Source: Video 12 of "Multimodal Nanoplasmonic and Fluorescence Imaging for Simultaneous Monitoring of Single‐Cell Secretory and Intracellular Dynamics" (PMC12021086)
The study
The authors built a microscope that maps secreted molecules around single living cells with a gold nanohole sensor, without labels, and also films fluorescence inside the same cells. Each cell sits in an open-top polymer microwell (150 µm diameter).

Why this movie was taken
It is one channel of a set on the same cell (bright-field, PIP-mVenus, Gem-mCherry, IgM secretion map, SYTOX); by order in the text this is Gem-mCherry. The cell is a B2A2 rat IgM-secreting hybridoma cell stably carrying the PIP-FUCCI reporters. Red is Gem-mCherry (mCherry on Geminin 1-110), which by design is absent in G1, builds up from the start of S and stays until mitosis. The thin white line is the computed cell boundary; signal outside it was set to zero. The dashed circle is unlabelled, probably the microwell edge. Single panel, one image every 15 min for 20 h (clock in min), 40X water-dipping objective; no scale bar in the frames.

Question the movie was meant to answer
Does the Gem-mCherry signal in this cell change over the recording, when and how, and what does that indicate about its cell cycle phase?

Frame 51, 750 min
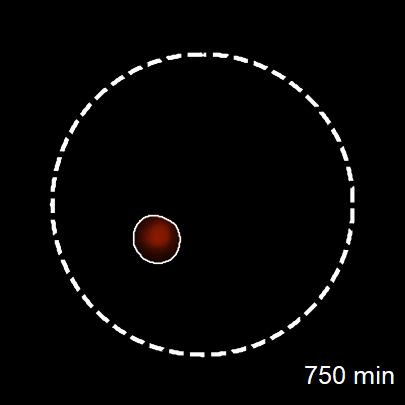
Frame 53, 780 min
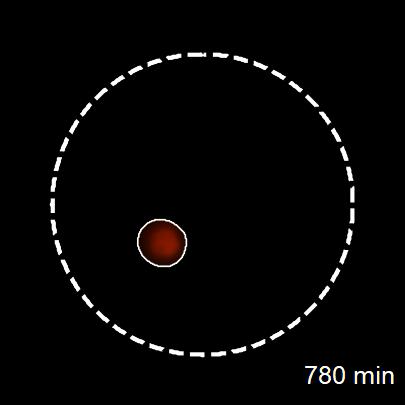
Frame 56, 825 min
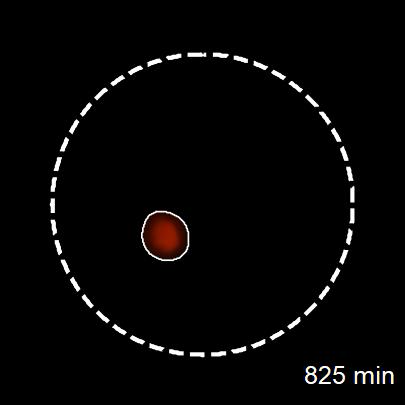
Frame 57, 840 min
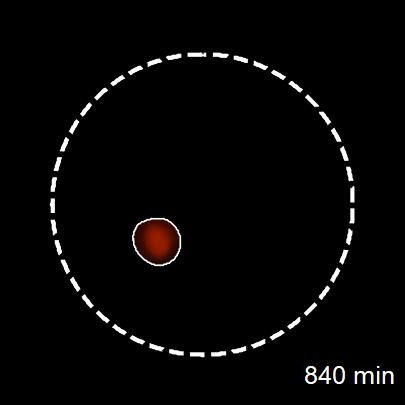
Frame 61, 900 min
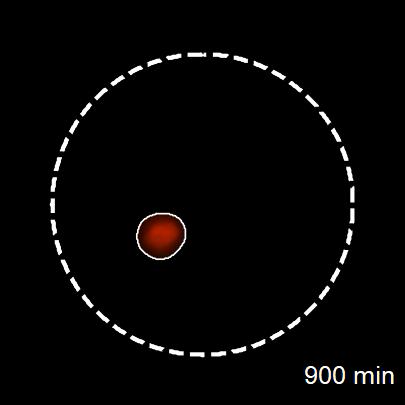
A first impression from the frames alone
Gem-mCherry accumulates faster than a stable protein made at a constant rate would. Seen (from the notes' totals): gains of about 23% over 750-855 min, 25% over 900-1050 min and 19% over 1095-1200 min, which is about 10-13% per hour throughout. The last value is a lower limit because the core is saturated. A stable reporter made at a constant rate from about 105-120 min should gain a shrinking fraction, near 9% per hour at 750 min and 6% per hour late. Inference: synthesis speeds up, for example because the reporter gene copies have doubled in S, the promoter becomes more active, or residual APC/C degradation keeps falling. Nonlinear display scaling, background subtraction, or the choice of intervals could mimic this.

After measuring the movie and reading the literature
Cell-cycle reporter builds up faster in G2
In the one undivided cell filmed, the red S/G2 reporter starts to build up faster about 10-11 hours in and then rises along a roughly straight, steeper line; the paper plots this curve, the cause is untested, and the one other mother cell available slowed down instead.

First, what cannot be tested or went against the claim. The movie holds no background, half-life or promoter control, so faster synthesis is inference. The one other mother cell decelerates through G2. And the plain gene-dosage account came out weak when tested.

The first reader claimed that Gem-mCherry gains about 10-13% per hour from 750 to 1200 min, faster than a stable protein made at a constant rate since S began. Half of that holds, in 1 of 1 cell here and 1 of 2 cells followed through G2.

The reporter does speed up. Summed red over 2-16.25 h, before heavy clipping, fits a broken line better than a parabola, a line or an exponential (AIC 903, 918, 971, 1040). The break is at 10.0 h and the later slope is 1.42 times the earlier (1.32-1.52); using all frames it is 11.25 h and 1.50, where a smooth curve fits almost as well. Growth is not exponential: the fractional gain falls from 12.6%/h over 12.5-15 h to 7.1%/h over 17.5-20 h, the last a lower limit because of clipping. Within the stated window a line does as well as any model, so the change comes before the window.

The display is probably nonlinear, but compressive: against values read by eye from Fig 4d, movie intensity follows a power near 0.7. Undoing it gives a ratio of 2.2-2.4. These sizes are approximate.

Why it speeds up is open. A larger cell with replicated gene copies should make more reporter. But outline growth predicts only 1.08-1.12, and a copy number rising through S fits much worse than a step at 11-12.75 h, some 3-5 h after S ends by the paper's call. A delay, a late-replicating insert, a G2 rise in expression, less degradation, or the division by background in the Methods could each add to it. Sub-hour steps are shared with PIP (r=0.63) and look like focus or segmentation.

In Video 16 the mother slows in G2, while both daughters lag and then rise faster at S entry, so no general rule for these cells follows.

The paper already plots the steeper rise for this cell (Fig 4d) and draws it in its schematic (Fig 4b), without comment. A roughly twofold production step in S/G2/M is known in yeast (PMC3723585). The finding is real in reduced form, its cause untested, and it is in the source.

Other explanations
1. Falling residual degradation (APC/C or other). For: 2 of 2 daughters show a lag then faster rise at S entry. Against: this break comes about 8 h after onset. About 0.2.
2. A G2 or promoter-wide rise in expression. PIP and Gem are encoded together by one CMV construct (shared transcript through P2A), and PIP climbs steeply at about the same time. PIP also regains stability in G2, so this is not decisive. About 0.15, counted within synthesis.
3. Background normalisation. Methods subtract and then divide by extracellular background at each time point, so a fading background would inflate late values. Background is zeroed in the movie, so this cannot be run. A doubling would need a large fall, and the dividing cell, same pipeline, decelerates. About 0.15.
4. Focus, cell rotation or nuclear compaction. Fits the shared sub-hour wiggles and may sharpen the break; unlikely to double a 10 h slope. About 0.1.
5. Display nonlinearity as the cause. It appears compressive, so it hides acceleration, and Fig 4d accelerates more. About 0.03.
6. PIP bleed-through. Gem is near zero when PIP is high at 1 h. About 0.02.
7. Maturation delay alone: gives an onset lag, not a break at 10 h (established knowledge). About 0.02.

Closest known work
Nearest for the observation: PMC12021086 (source, opened), Fig 4b and 4d. Left as new: only the fitted break and the loss of exponential growth, in one cell.
Nearest for the mechanism: PMC3723585 (opened): in single yeast cells, transcription of constitutive and tetO promoters about doubles in S/G2/M, consistent with dosage for constitutive genes. Same: a production step in the cycle. Differs: yeast, no degron, many cells, growth measured.
PMC6206055 (opened): theory; constant-rate models give linear protein growth, limiting polymerases and ribosomes give exponential growth, and dosage has a small effect on protein level. Differs: no degron reporter.
PMC11564245 (opened): PIP-FUCCI in HUVEC, slight Gem lag at S entry, traces plotted; slope not analysed in the passages read.
PMC11219882 (opened): PIP-FUCCI in human intestinal cells, example trace; slope not analysed in the passages read.
The original PIP-FUCCI paper was not returned.

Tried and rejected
Steady exponential gain of 10-13%/h: worst fit over 120-975 min, and the fractional gain falls. One line from onset: rejected against a break. Outline growth alone, and growth times a copy ramp over S: both fit much worse than growth plus a late step. Display nonlinearity as cause: wrong direction. Bleed-through: not seen. A first segmentation of the dividing cell included the white line between daughters; redone. A check failed on syntax and was rerun as a check.

